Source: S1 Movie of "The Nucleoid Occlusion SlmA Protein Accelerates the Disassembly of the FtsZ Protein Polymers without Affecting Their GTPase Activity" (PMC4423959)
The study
The authors use purified E. coli proteins, in solution and inside cell-sized lipid vesicles, to test how the nucleoid occlusion protein SlmA, alone or bound to its specific DNA sequences (SBS), acts on polymers of the division protein FtsZ.

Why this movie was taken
It is the SlmA plus SBS condition of the vesicle experiments; FtsZ alone and FtsZ with SlmA but no DNA were imaged for comparison. There are no living cells. A permeable giant unilamellar vesicle (egg PC with 10 mol% DMPC) encloses 12 µM FtsZ, 10 µM SlmA, 2 µM consensus SBS DNA and the crowder Ficoll 70. GTP and Mg2+ added outside diffuse in and trigger FtsZ assembly into bundles. Green is FtsZ-Alexa 488 (1.2 µM, a tracer for all FtsZ); SlmA, DNA and membrane are not shown in a separate colour. Confocal, one panel, 9 frames. No clock or scale bar is printed, and the frame interval is not stated; whether frames are single sections or projections is unclear.

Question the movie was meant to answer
How is FtsZ distributed inside the vesicle over time after assembly is triggered, when SlmA and its DNA are present?

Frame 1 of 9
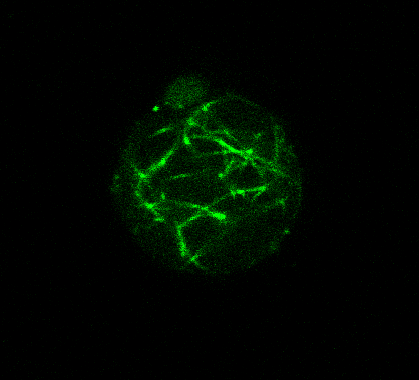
FtsZ, the bacterial tubulin homologue that builds the division ring, has already assembled here: FtsZ-Alexa 488 marks a branched network of bundles crossing the vesicle, so GTP and Mg2+ have evidently entered through the permeable membrane. FtsZ bound to GTP polymerises into thin protofilaments, and Ficoll crowding favours their lateral association, so each visible strand probably contains many filaments, with the thicker stretches and junctions holding more. FtsZ hydrolyses GTP as it polymerises, and GDP-bound subunits leave readily, so bundles persist only while assembly keeps pace with loss.

In E. coli, SlmA bound to its chromosomal SBS sites counteracts FtsZ assembly over the nucleoid, helping keep the ring off unsegregated DNA. The experiment asks whether SlmA and SBS alone, without other division proteins, change how long bundles last.

At this moment SlmA–SBS has not prevented bundling. A weaker, uneven signal between the strands, about half to two-thirds of the lumen's average, suggests a remaining pool of unassembled FtsZ or polymers too small to resolve, plus haze from bundles out of focus. FtsZ forms no continuous layer at the membrane, as might be expected without its anchors FtsA and ZipA. The small neighbouring compartment, a bud or another vesicle, holds only diffuse FtsZ, yet its signal matches the average of the whole main lumen, network included. It therefore probably encloses FtsZ at a similar concentration without bundling it. If SlmA–SBS speeds disassembly, the bundles should give way to that diffuse state.

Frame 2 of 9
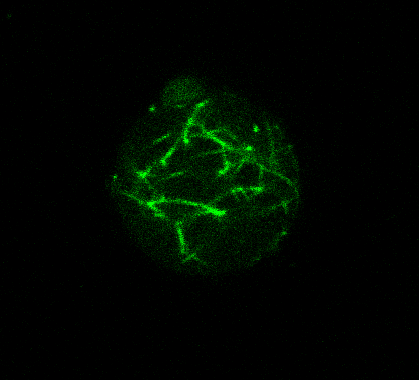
The FtsZ network largely holds over this interval while individual links change. Most bundles and junctions can be recognised from the previous frame, so FtsZ assembly is still roughly balancing loss despite SlmA–SBS. The strand that joined the lower upright bundle to the central one has faded, and a gap has opened in the bundle on the left flank. Meanwhile, the central bundle now runs more continuously to its left junction, and thin strands reach toward the membrane on both sides.

Fading could mean that GDP-FtsZ is leaving faster than GTP-FtsZ replaces it, with thin links holding fewer filaments and so failing first. But unanchored bundles can also drift or bend through the focal plane, which would explain gains and losses alike; this pair of frames cannot separate the two. The diffuse FtsZ between strands has not risen and is if anything slightly weaker, so the frames give no sign yet of the subunit release that net disassembly would bring.

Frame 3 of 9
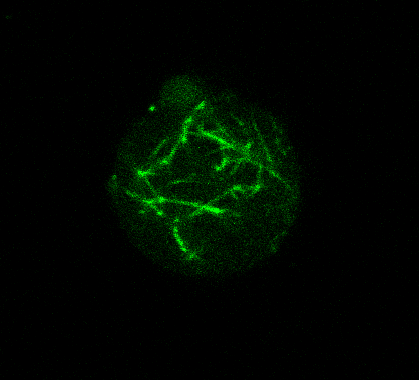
The FtsZ bundles are moving and flexing more than they are shrinking. The lower upright bundle, nearly straight before, now bows into an arc while staying about as long, as a flexible bundle unanchored along its length would do under thermal forces. A short isolated strand beside the left-flank bundle has also turned to lie more nearly parallel with it. The gap in the left-flank bundle noted earlier is now partly bridged by FtsZ, so it was probably a stretch out of focus or a lightly populated link, rather than the start of lasting breakdown.

A link also comes into clearer view between the left junction and the central bundle. Along the right flank, where an upright strand and a strand reaching the membrane were visible before, FtsZ now lies in one long slanting line, more likely the same strands shifted than a new bundle. The thin strands near the lower right membrane fade. Several thick bundles look slightly dimmer, but the diffuse FtsZ pool has barely changed and the total length of bright bundle is about the same. Net disassembly by SlmA–SBS is therefore not yet evident: the main junctions persist, and assembly still roughly matches subunit loss.

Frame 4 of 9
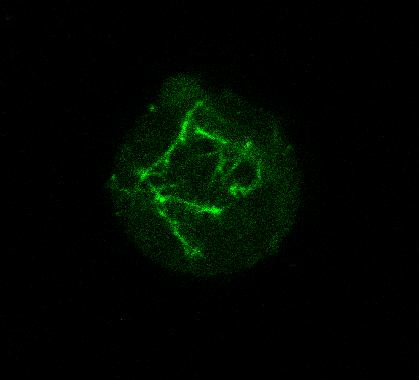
The balance now appears to be tipping toward FtsZ loss, with thin links going first. The long strand on the right flank has all but disappeared, the diagonal link from the central bundle to the right-hand hook is gone, and the upper bundle stops short of its former junction. The total length of bright bundle is down by about a fifth. Between the remaining strands, diffuse FtsZ looks only slightly stronger, mainly in the darkest spaces. Losing fine bundles while the diffuse pool rises is what net disassembly predicts: GDP-FtsZ leaves, and bundles with few filaments have little reserve. Defocused bundles could also add haze, so this is suggestive rather than proven.

The loss is uneven. The left-flank bundle is more continuous. The lower bundle has straightened and swung over, keeping its foot near the membrane, so that it now meets the central bundle at its left-hand junction instead of partway along, where the link that faded in frame 2 had joined. This is a new contact rather than recovery of the old one, and suggests that moving bundles can meet and join even as FtsZ is lost, unless they merely overlap. SlmA–SBS may be speeding turnover, but only the comparison vesicles without DNA can attribute the loss to it.

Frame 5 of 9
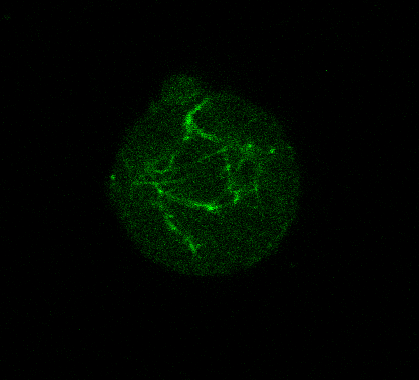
FtsZ loss now reaches the thicker bundles as well as the thin links, and the share of the fluorescence held in bundles drops by about half in this one interval. The right-hand hook has dimmed to faint traces with a short brighter tip, the left junction has lost its dense core and frayed into fine strands, and the left-flank bundle has a gap below its upper part. The lower bundle is dimmer and patchier. Meanwhile the diffuse FtsZ signal is stronger and more even across the vesicle. Bleaching would dim both pools, so this opposite change strengthens the case for net disassembly, with GDP-FtsZ leaving faster than GTP-FtsZ rejoins, although bundles moving out of focus may contribute.

The upper bundle again meets the left-flank remnant at a bright junction, so its gap in frame 4 was probably movement or a temporary break, not lasting loss. That junction and the central bundle persist, perhaps because they hold more filaments. The trend fits SlmA–SBS promoting disassembly, but falling GTP could produce it too.

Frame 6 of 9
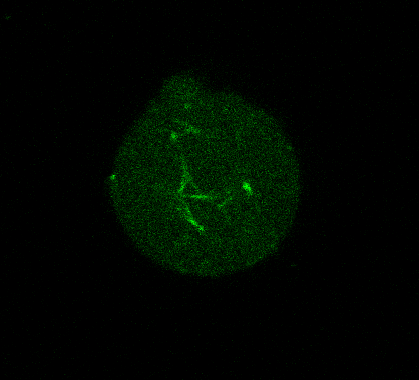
The FtsZ network has lost its connectivity, in its largest rearrangement so far: one small branched remnant and a few isolated bits remain, while diffuse FtsZ now fills the spaces the network enclosed. The upper bundle and its bright junction are reduced to faint traces and a spot, and the right-hand links are gone. This corrects my suggestion that the upper junction was protected by holding more filaments; at most, that delayed its loss.

Loss of bundles throughout the vesicle as the diffuse pool evens out is hard to explain by defocus alone, and points to GDP-FtsZ leaving faster than GTP-FtsZ is added. About two-thirds of the surviving bundle area lies in one piece whose arms meet at a node, resembling the former meeting point of the central and lower bundles, now farther inward and with shorter arms. If so, the bundles have shortened while their junction held, and the piece shifted once its outer connections were lost; a regrouped set of drifting fragments is the alternative. The compact body on the right could be a bundle seen end-on or a dense remnant. SlmA–SBS could be driving this collapse, but GTP depletion remains possible.

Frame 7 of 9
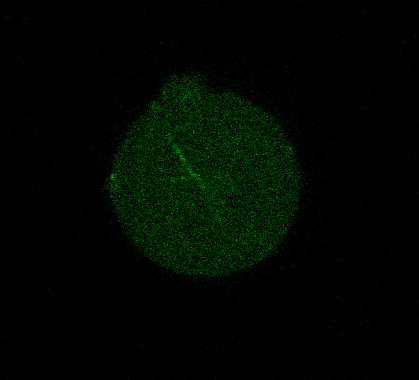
FtsZ disassembly is now nearly complete in the imaged part of the vesicle: the arc, the short crossbar and the compact body on the right have all gone, leaving one thin, faint, nearly straight bundle about a third of the vesicle's diameter long. It matches no earlier bundle clearly, so it is probably a released remnant that drifted or rotated into view, although fresh local assembly cannot be excluded. The compact body's loss shows it was not a stable aggregate fixed in place; it may have dissolved or, if it was a bundle seen end-on, turned away.

The vesicle keeps its size and outline, and diffuse FtsZ remains strong and nearly uniform, so most of the protein has been retained. The fluorescence of the whole imaged section is nevertheless somewhat below that of frame 1; the bundle-free side compartment has dimmed too, so modest bleaching probably explains much of this. The diffuse pool is probably GDP-FtsZ subunits and short oligomers too small to resolve. Speed alone does not identify the cause: SlmA–SBS may hasten subunit loss, while exhausted GTP would leave the same diffuse state.

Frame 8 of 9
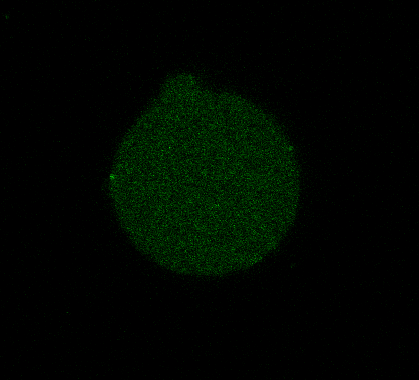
FtsZ now has no resolvable bundles in the imaged part of the vesicle: the last thin strand has gone, and FtsZ-Alexa 488 fills the lumen evenly. The strand left no shorter pieces or new position to follow, so it probably dissolved as GDP-FtsZ left unreplaced, although a single free fragment could also have drifted out of focus. The diffuse pool does not visibly brighten, as expected when one thin bundle releases little protein into so large a volume.

No new bundle has formed, which weakens the fresh-assembly alternative I left open in frame 7 and suggests that conditions no longer support bundling. Short protofilaments below the resolution limit may still exist. A small bright spot at the left edge has stayed at the same place on the membrane since frame 1, so it is not a product of the network's breakdown; it could be a little FtsZ held at the membrane or an inert aggregate, and it shows no growth. Whether SlmA–SBS brought the system here sooner than GTP depletion alone would is still a matter for the comparison vesicles.

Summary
FtsZ polymerises when bound to GTP, and crowding by Ficoll gathers its filaments into bundles that in other work come apart slowly (PMC4752323). Hydrolysis produces GDP-FtsZ, which leaves readily, so bundles last only while GTP-FtsZ replaces it. In solution, SlmA bound to SBS DNA speeds the loss of FtsZ polymers (PMC9974302).

No clock is given, so times are frame numbers; frame 9 is blank. In frame 1 a branched bundle network already crosses the vesicle; the movie misses its assembly. Through frame 3 the network flexes, and gaps open and close, but the main bundles persist, so gain and loss roughly balance. In frames 4–5 thin links and then thicker bundles fade while diffuse FtsZ rises. By frame 6 one small branched remnant and a few isolated bits are left. Frame 7 retains one faint strand, and by frame 8 FtsZ is evenly diffuse.

The vesicle keeps its outline. The section's total fluorescence falls by about a fifth, but the bundle-free side compartment dims by a similar proportion, so this is probably mostly bleaching and FtsZ was largely redistributed rather than lost. The diffuse pool is probably GDP-FtsZ subunits and short oligomers.

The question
With SlmA and SBS present, FtsZ starts with much of its signal in a bundle network within the lumen and ends evenly dispersed. For this vesicle the movie answers the distribution question clearly: frames 1–3 show the network, 4–6 its loss alongside rising diffuse signal, and 7–8 the dispersed state. The opposite changes in the two pools argue against bleaching or defocus as the main explanation.

It answers only partly in time, because assembly precedes frame 1 and the interval is unknown. It does not show that SlmA–SBS caused or hastened the loss; GTP depletion could look the same. That needs the comparison vesicles, and this is one vesicle.

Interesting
1. The small adjoining compartment holds only diffuse FtsZ in every frame, yet its signal stays close to the main lumen's average, bundles included. Too little FtsZ is therefore unlikely to be why it lacks bundles. It might lack GTP, or be too small for bundles; if joined to the lumen, it might exclude them. The observation is firm, the cause uncertain. Membrane dye, bleaching one compartment to test exchange, and vesicles of varied size would help.

2. Bundles lose FtsZ steadily, but the network falls apart more suddenly. Bundles hold about 30% of the lumen signal in frames 1–2, then about 27, 22, 11, 5 and under 1% in frames 3–7, whereas most connectivity goes between frames 5 and 6. Bundles may thin until their links fail. Confidence is moderate, since frame spacing may be uneven and the percentages depend on where a bundle is judged to end. Timed z-stacks with a GTP-regenerating system could test this.

3. A small spot at the left membrane edge is present from frame 1 and outlasts the bundles, so the breakdown did not make it; another beside the side compartment fades between frames 4 and 5. In other work SlmA binds lipid membranes (PMC7468209), and condensates containing GDP-FtsZ, SlmA and SBS gather at lipid surfaces (PMC9670838); an inert aggregate is as likely here. Confidence is low. Labelled SlmA, photobleaching recovery and fresh GTP could test whether the spot exchanges or seeds assembly.

